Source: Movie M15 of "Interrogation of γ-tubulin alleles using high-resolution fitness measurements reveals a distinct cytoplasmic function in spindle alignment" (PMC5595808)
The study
The authors compare yeast carrying point mutations in γ-tubulin, the protein that nucleates microtubules at the spindle pole bodies (SPBs). The Y362E mutation puts a negatively charged residue in place of a tyrosine that is phosphorylated in vivo. They use genetic interaction screens and live imaging of the spindle before anaphase.

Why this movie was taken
It belongs to a set (M10-M15) of representative wild-type and γtub-Y362E metaphase cells, used to look at astral (cytoplasmic) microtubules. The file does not state the genotype; from its place at the end of the set it is probably γtub-Y362E, but this is unsure. Green is Venus-Tub1 (α-tubulin, microtubules); red is Spc42-Cerulean (SPBs). Single panel, spinning-disk confocal, probably a maximum projection of about 30 planes, 25 °C. 61 frames, 5 s apart, for 5 min; the SPB channel was collected only every 10 s. No scale bar or clock is printed.

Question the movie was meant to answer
How many astral microtubules are seen at each SPB, where do they point, and how does the spindle move over time?

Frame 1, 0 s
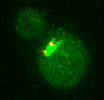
This is a budding yeast cell before anaphase, with a short bipolar spindle still wholly inside the mother. Yeast keeps its nuclear envelope through mitosis, so the SPBs, marked by Spc42, sit embedded in it. At each SPB, γ-tubulin complexes nucleate microtubules on two faces: inward ones build the spindle and hold kinetochores, while outward astral ones probe the cytoplasm. In wild-type cells, Kar9 with myosin on actin cables, and later dynein at the cortex, work through astral microtubules to align the spindle and draw one pole toward the bud. Tyr362 probably lies in γ-tubulin's folded body rather than its tail: the neighbouring Ser360 is modelled on the surface that may face the γ-tubulin complex partners Spc97 and Spc98 (PMC3088709). The movie asks whether the charge at this site changes astral number, direction and spindle movement; this cell is probably the mutant.

Venus-Tub1 is packed into a thick bar between two SPBs, over a haze of mostly unpolymerised tubulin. The spindle lies near the neck but roughly across the mother–bud axis, so it is close to the bud without being aligned. A tapering extension running past the pole farther from the cell edge is probably an astral microtubule pointing into the mother, though which SPB it comes from is unclear; a fainter stub near that pole is less certain. No microtubule clearly enters the bud. Both Spc42 spots sit to the same side of the bar, suggesting channel offset, perhaps with astral bundles widening the bar, rather than detached poles.

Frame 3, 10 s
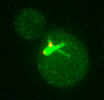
The spindle now shows several separate astral microtubules spreading into the mother. A thin Venus-Tub1 filament, only a dim trace at 0 s, is distinct by 5 s and persists at 10 s, running deep into the mother; the thicker extension continues to splay away from it. Yeast astral microtubules grow at about 1.4 µm per minute in other work (PMC6754230), so this filament probably already existed and became easier to resolve rather than growing from nothing in 5 s. Both join the spindle's mother-facing flank, well away from the nearer Spc42 spot, and the thicker one lines up with the pole next to the cell edge. It may therefore start at that pole and run alongside the spindle.

The stub beside the other pole's Spc42 signal, the one farther from the cell edge, also persists, strengthening the earlier tentative reading. Its tip swings progressively toward the neck, as expected if Kar9–myosin guides it along actin or if it simply pivots at the SPB. No microtubule visibly enters the bud.

The Spc42 spots barely shift and keep nearly the same angle, so the bar's flatter look probably reflects astral bundles merging with its end rather than real spindle rotation.

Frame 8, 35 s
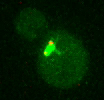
The long mother-directed astral microtubules are lost, one of them too abruptly for ordinary shrinkage. The thicker extension is shorter by 15 s, as catastrophe, the switch from growth to shrinkage, would predict. The thin filament still has its full length at 15 s but by 20 s has lost an outer stretch nearly as long as the spindle, leaving a blunt shoulder. That would be roughly 1 µm in 5 s, against a published shrinkage rate near 2 µm per minute (PMC6754230), so it probably also pivoted out of view or came loose. By 30–35 s a short microtubule again points into the mother, from regrowth or swinging back into view. A faint new filament near the neck-side SPB is seen only at 35 s. The neck-directed stub has shrunk or merged with this pole, and none clearly enters the bud.

Venus-Tub1 now forms a compact bar between the Spc42 spots, which still sit slightly to one side of it. The earlier sideways placement therefore came partly from merged astral bundles and partly from an offset between channels. The Spc42 pair also rotates by roughly 10°, a modest real turn, leaving the spindle still largely across the mother–bud axis. Cortical pulling or passive pivoting could explain it.

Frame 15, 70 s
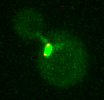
The neck-side SPB has now sent an astral microtubule to the bud, the first clear link in this movie. At 40 s a Venus-Tub1 filament rises from this pole and its tip comes close to the neck by 45 s. It leans toward the bud, touches the bud's edge only faintly around 50–60 s, and by 65–70 s is about half as long again as at 40 s, with its tip just inside the bud's outline. In wild-type cells, Kar9 lets myosin carry plus ends along actin into the bud, which would fit this sweep, though growth plus free pivoting could also explain it.

Other astral microtubules turn over. The mother-directed one fades by 45–50 s, while another, brief at 40–45 s, forms a V with the neck-directed filament. A side-pointing one is seen from 55 to 65 s and is diffuse at 70 s. The neck-directed one clearly starts at this pole; the others join the spindle near it or along its flank, so the second pole's share is uncertain.

The Spc42 axis wobbles without lasting alignment, so contact has not yet pulled the spindle around.

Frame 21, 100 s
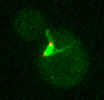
The astral microtubule from the neck-side SPB keeps growing as it sweeps across the neck and along the bud. It is about 30% longer at 95 s than at 70 s. Its tip stays at or just inside the bud's outline while it pivots from the near to the far side of the neck by 85 s, then lies along the bud's edge at 90–95 s. By 100 s it has shortened back to the neck region. In other work, pivoting in wild-type cells is largely driven by the Kar9 pathway (PMC3983083), so transport along the bud cortex fits, as does sliding or passive pivoting. A link to Y362E is only a guess.

The spindle slips slightly away from the neck until 80–85 s, as a growing microtubule pushing on the bud could cause. It then returns and turns about 20° by 90 s, lying even more across the mother–bud axis. The Spc42 spots also separate by about a quarter, from lengthening or less tilt in depth. The turn fits a pull on either pole.

The diffuse side signal resolves into one or two mother-directed microtubules at 85 s, and a brighter bundle by 100 s. Its base follows the spindle's flank toward the other SPB, so that pole may have nucleated it.

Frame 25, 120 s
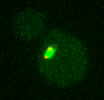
Both sets of long astral microtubules disappear within about 15 s, leaving the spindle without a clear link to the neck or the mother cortex. The neck-directed filament is shorter and dimmer at 105 s, a faint stub at 110 s and gone by 115 s, as expected after catastrophe. The mother-directed bundle instead seems to break up: by 105 s a near-empty stretch separates its base from an outer segment, which is shorter at 110 s and gone by 115 s. Tip shrinkage alone explains that poorly, so breakage, release from the SPB, or one microtubule tilting while another shrinks may contribute.

As the neck link vanishes, the spindle retreats into the mother, mostly between 110 and 115 s. The Spc42 signal lags at 115 s because that channel was not re-imaged, but by 120 s both SPBs have moved, the neck-side one farther. A shrinking microtubule held at the neck should pull the pole toward it, so this one had probably released, letting the nucleus relax back; pulling from the mother is also possible.

The Spc42 spots are closer together, from tilt or slight shortening, and the spindle remains largely across the mother–bud axis.

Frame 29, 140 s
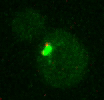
The cell is starting to rebuild astral microtubules, but these mostly point into the mother. From 125–130 s, a faint Venus-Tub1 process emerges beside the neck-side SPB. It splays sideways into the mother by 135 s and is longer but very dim at 140 s. A fainter streak near the other SPB appears at 135 s and is clearer at 140 s. It may be that pole's first astral microtubule, although its base is not resolved and its position shifts between frames.

The spindle stays nearly still until 135 s, then jumps toward the neck by 140 s. Both Spc42 spots move together with little change of angle, so the nucleus is carried along rather than aligned. This recovers at least part of the earlier retreat with no clear microtubule in the bud. A short nub toward the neck at 130–135 s hints at an unresolved link there, but pushing from the mother side or passive nuclear drift is also possible. This weakens my idea that the retreat was simple relaxation after release.

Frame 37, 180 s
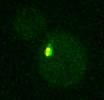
The spindle makes its first substantial turn toward the mother–bud axis but does not keep it all. The Spc42 axis and Venus-Tub1 bar swing roughly 40–50° between 140 and 160 s, until one pole faces the neck and the spindle lies within about 30° of the axis. A faint astral microtubule extends from the neck-side SPB at 145 s and tilts toward the neck by 155–160 s, which suits a pull such as Kar9–myosin guidance. However, the opposite pole moves farther, swinging deeper into the mother, and shows a short mother-directed process at 150–155 s, so pulling there could also drive the turn. This supports the earlier tentative view that both poles carry astral microtubules.

By 180 s the spindle has partly swung back, by about 20°, and the neck-side pole has retreated. Its remaining astral stub now misses the neck, and the opposite process is no longer evident. Attachment was probably weak or brief. The poles also look much closer: their projected separation nearly halves between 170 and 180 s. So large and sudden a change fits the spindle tipping in depth better than shortening; there is no anaphase elongation.

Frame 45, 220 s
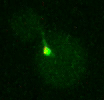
The cell re-establishes an astral link toward the bud, this time a longer-lasting one. The neck-side SPB's stub, which missed the neck at 180 s, swings back toward it by 195 s. It then reaches the neck and the bud's near edge by about 200–205 s, and from 210 to 220 s a thinner outer part lies just inside the bud's outline. It roughly doubles in length between 180 and 215 s. If the mother is about 5 µm wide, that is near 2 µm per minute, within the published range for growth (1.4 ± 1.1 µm per minute; PMC6754230), so polymerisation could account for it, with reorientation into view perhaps adding. The steady sweep toward the bud fits Kar9–myosin transport along actin, though capture after free pivoting is also possible.

A short, faint mother-directed process appears on the spindle's opposite flank around 200–205 s and is clearer at 220 s. Opposing links could limit net movement: the spindle shifts only slightly toward the neck at 200 s, then returns by 215 s. The Venus-Tub1 bar becomes rounder and the Spc42 spots stay crowded at little more than a third of their starting separation, more likely from tilt in depth than collapse, so alignment is hard to judge. Contact with the bud still has not drawn a pole into it.

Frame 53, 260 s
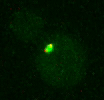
The second link to the bud coincides with a brief neckward lunge of the spindle, then fails, leaving the spindle across the mother–bud axis again. At 225 s the astral microtubule still reaches inside the bud's outline. By 230 s it is much shorter but still spans to the bud's edge, because the Venus-Tub1 bar has jumped toward the neck and the neck-side SPB has moved farther than the other. A pole pulled ahead of its partner fits a microtubule that shortens while held at the bud, though motor pulling is equally possible. The mother-directed process is faint at 225 s and no longer clear by 235 s, so loss of an opposing link may also have freed the spindle. The spindle stays forward at 235 s and has partly fallen back by 240 s.

The microtubule is a faint remnant at 240 s and gone by 245 s. Without it, the spindle turns about 35° between 240 and 250 s and holds that angle at 260 s, with no clear astral microtubules to explain the swing. Nuclear relaxation or an unresolved microtubule could drive it. The Spc42 spots already separate again by 230 s and remain apart, supporting tilt rather than collapse at 220 s.

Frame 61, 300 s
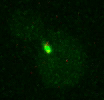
The cell makes a third link to the bud neck, and the spindle ends closer to the mother–bud axis than for most of this movie. It changes little until 265 s, then turns roughly 55–60°, almost all of it by 290 s. The turn begins at 270–280 s, before a neck link is visible, while a short astral microtubule from the upcoming neck-side SPB points sideways into the mother. Its largest step falls between 280 and 285 s, just as a microtubule first points toward the neck, so a pull there could have driven most of the turn. The microtubule is longer at 295 s, reaching about the neck, and only a faint stub at 300 s. Kar9–myosin could have swept one microtubule across, but a second microtubule is equally possible.

The spindle pivots almost in place, so any pull probably produced torque rather than net movement into the bud. The Spc42 signal is weak at 300 s, making exact pole positions uncertain.

Over 5 min, astral links to the neck or bud repeatedly form and fail, with no pole entering the bud and no anaphase elongation. One cell of uncertain genotype cannot tie this to Y362E.

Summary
A preanaphase budding yeast cell positions its spindle through astral microtubules nucleated by γ-tubulin on the SPBs' cytoplasmic faces. In other work, Kar9–myosin guides their plus ends along actin, and cortical dynein can pull them. Here the spindle starts near the neck but roughly across the mother–bud axis, with astral microtubules mainly pointing into the mother (0–15 s). These turn over, and the neck-side SPB makes a first link, its tip just inside the bud's outline by 65–70 s. That microtubule grows while sweeping across the neck and along the bud's edge until 95 s. Long astral microtubules on both sides are lost by about 115 s as the spindle retreats. A large turn toward the axis at 140–160 s partly reverses. A second link, present from about 200 s, accompanies a brief neckward lunge at 230 s and is gone by 245 s, while the spindle swings back across. A third, brief link (about 285–295 s) accompanies a turn that began just earlier, ending closer to alignment. No pole enters the bud, and no anaphase elongation occurs.

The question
The movie answers partly. None to about three astral microtubules are resolvable at once (three at about 10, 40 and 85 s; none at 120 s). The bud-directed ones come from the neck-side SPB. The mother-directed ones join the spindle's flank, and some (10 and 100 s) may start at the other pole, which probably carries short ones at times (150–155 s), so a firm count per SPB is not possible. They alternate between the mother and the neck or bud's edge (mother, 0–10 s; bud, 70–95 and 210–225 s). The spindle shifts back and forth near the neck and makes turns of about 35–60° (140–160, 240–250 and 265–290 s). The poles' projected separation falls to little more than a third of its starting value at 180–225 s and then partly recovers, so the spindle probably tips in depth. Tilt, and cytoplasmic fluorescence fading by about 60%, limit late counts and angles. A mutant effect cannot be judged without confirmed genotype and wild-type cells.

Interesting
First, the spindle moves both with and without a matching link. At 225–230 s it lunges neckward, neck-side pole first, as the bud-reaching microtubule shortens, which fits a pull. Yet it jumps neckward at 135–140 s and swings at 240–250 s with no clear link. Dim microtubules or forces on the nucleus could be responsible. The movements are fairly certain, their cause is not. Brighter 3D imaging with a nuclear-envelope marker, with and without brief nocodazole, would test this.

Second, the bud-directed microtubule sweeps past the neck and along the bud's edge (70–95 s), still lengthening, without drawing the pole in, suggesting weak capture or sliding. Pivoting in wild-type cells is largely Kar9-driven (PMC3983083), so the sweep alone is not a sign of a defect. I am moderately sure of the sweep, since projection hides depth. Imaging Kar9 or dynein at plus ends, and repeating in kar9Δ and dyn1Δ cells, would separate guidance from passive pivoting.

Third, some mother-directed microtubules vanish too fast or too unevenly for tip shrinkage: one loses about a spindle length between 15 and 20 s, and a bundle at 105 s leaves an outer segment apart from its base. They may have broken or detached from the SPB, a possible nucleation or anchoring defect, but confidence is low because pivoting in depth or overlapping microtubules could mimic this. Faster volumetric imaging with a plus-end marker would distinguish these.

